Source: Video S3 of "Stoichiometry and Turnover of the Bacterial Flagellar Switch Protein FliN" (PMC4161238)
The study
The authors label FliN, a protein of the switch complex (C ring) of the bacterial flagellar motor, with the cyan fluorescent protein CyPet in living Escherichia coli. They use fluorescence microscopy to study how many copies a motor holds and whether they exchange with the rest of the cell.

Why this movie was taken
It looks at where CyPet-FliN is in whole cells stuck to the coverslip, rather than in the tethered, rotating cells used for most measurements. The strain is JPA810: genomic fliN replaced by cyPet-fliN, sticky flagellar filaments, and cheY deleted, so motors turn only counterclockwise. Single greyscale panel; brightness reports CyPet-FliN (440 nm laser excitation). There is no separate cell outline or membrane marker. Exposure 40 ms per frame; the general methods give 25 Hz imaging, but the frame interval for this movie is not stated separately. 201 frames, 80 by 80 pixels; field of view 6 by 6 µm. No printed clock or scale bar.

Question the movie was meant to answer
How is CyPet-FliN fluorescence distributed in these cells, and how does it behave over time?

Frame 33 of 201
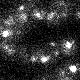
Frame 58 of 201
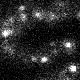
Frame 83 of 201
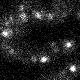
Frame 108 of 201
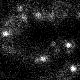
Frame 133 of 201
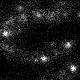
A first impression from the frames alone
A dim CyPet-FliN assembly wanders between preferred positions near a fixed motor. Seen: its distance from the neighbour goes from about 0.8 µm (frames 35-58) to about 0.6 µm (108-158) and back to about 0.77 µm at the end. In the close phase (about 108-155) it also sits about 0.15 µm off its earlier line across the cell, then returns. The bright neighbour stays put, so the cell is not drifting or rolling. Knowledge: a finished basal body is held by the rod and the rings around it in the wall. Inference: the slow, confined movement with long dwells fits a basal body with FliN but no wall anchor, or a FliM-FliN aggregate held near the membrane. Two fixed dim motors that fluctuate in turn would also give two preferred positions.

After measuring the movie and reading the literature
A dim flagellar-protein spot wanders beside a motor
In one bacterium a faint cluster of the flagellar switch protein FliN creeps back and forth within a small patch beside a brighter, nearly still spot, but the authors published this movie to show such moving spots and already suggested they may be switch complexes not yet anchored in the cell envelope.

A finished flagellar motor is pinned because its rod passes through the wall (established knowledge), so a C-ring protein spot that moves deserves a check. In the lower rod of Video S3 one dim CyPet-FliN spot moves; the evidence is one track in one cell.

What cannot be settled comes first. The movie has no MS-ring, rod or outline marker, so the spot's identity is untested. The idea of preferred positions is weak: along the cell the track is no different from a confined random walk, and only across the cell does it look two-level, in a test that did not include a plain random walk. Unconfined diffusion is not excluded (P = 0.07 and 0.12). The bright neighbour shifts by almost half a pixel. Averaging along the track sharpened the spot in only two of six epochs, and no model fits down to noise.

The motion itself holds. Separation from the neighbour runs 10.7, 7.8, 10.5 pixels in the three stated intervals. A motionless artificial spot of the same brightness scatters 0.27 by 0.13 pixels against the observed 1.18 by 0.76, and an artificial moving spot is recovered faithfully. Two other spots apparently on the same rod stay put. One moving spot beats two blinking fixed spots, with a test that chose correctly on artificial data of both kinds. Close approaches also happen earlier, so this is wandering, not one excursion. Distances are probably two thirds of those stated, since the camera pixel is 50 nm (inference). A reversible dip in brightness near frames 160-188 is unexplained.

The best reading, by inference, is a partial FliM-FliN assembly near the membrane that the wall has not captured, perhaps 55-60 FliN by comparison with its neighbour. A basal body without a completed rod is somewhat likelier than a free cluster, mainly by analogy with B. subtilis.

In Video S2 one spot likewise separates from a bright motor while eight others stay fixed, although the partner also moves. That is one of two other movies; the third cannot test it.

The phenomenon is published. The source paper titles Videos S2 and S3 "Moving CyPet-FliN spots", estimates 20-80 molecules, and offers the same two explanations. All its figures and supplements were viewed; none plots a track. B. subtilis basal bodies were later shown to be mobile until the rod forms. What is left is one quantified track.

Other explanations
1. Two fixed dim motors fluctuating in turn (about 4%). Against: BIC 583 worse, continuous positions. Three fixed spots lose by BIC 336. For: residuals remain in all models, and registered averaging did not consistently sharpen the spot (2 of 6 epochs).
2. Localisation noise or crosstalk (<2%). Against: static injection.
3. Drift or local tilt (about 5%). Against: two fixed spots apparently on the same rod. For: the neighbour's shift of 0.4-0.5 px.
4. Fragment or neighbouring cell overlying the rod (about 3%): no outline channel, cannot be excluded.
5. FliM-FliN aggregate not on a basal body (about 33%). For: nothing in the movie marks a basal body. Against: only analogy with rod mutants. FliN forms no spots without FliM (Fig 1C), which does not rule out aggregates containing FliM.
6. Unconfined membrane diffusion (a rival to 'confined', not to 'moving'): x range 5.3 px vs Brownian median 8.1, P=0.07; y P=0.12. Not excluded.

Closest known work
Nearest: PMC4161238 (source, opened): same movie, same moving spots, same two candidate natures. Left as new: one quantified track (size of patch, slow D, brightness dip).
PMC12153297 (opened): B. subtilis FliM-GFP basal bodies mostly stationary, rare ones mobile, more so early in assembly and in rod mutants. Same idea, tested genetically, in another organism and without subunit exchange. It says E. coli basal bodies were reported to show free and restricted diffusion, citing Fukuoka et al. 2007 J Mol Biol 367:692 (not opened; known only through that citation).
PMC4295842 (opened): Yersinia SctQ, stationary and mobile molecules (threshold 0.15 µm2/s): fast single molecules, not slow clusters.
Seen in search only: PMC10769875, PMC9769973, PMC13584718.

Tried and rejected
Rejected: whole-cell drift, static-spot error, one, two or three fixed spots, a single far-near-far cycle, discrete sites along the axis. Checked: saturation (3.8% of pixels at 255 in frame 1, 0.03% at the end; saturated pixels masked in fits) and repeated frames (none). Inconclusive: registered averaging. Not run, call budget spent: random-walk null for the y levels, y relative to a fixed spot, fitting of the four unsteady spots in S3.

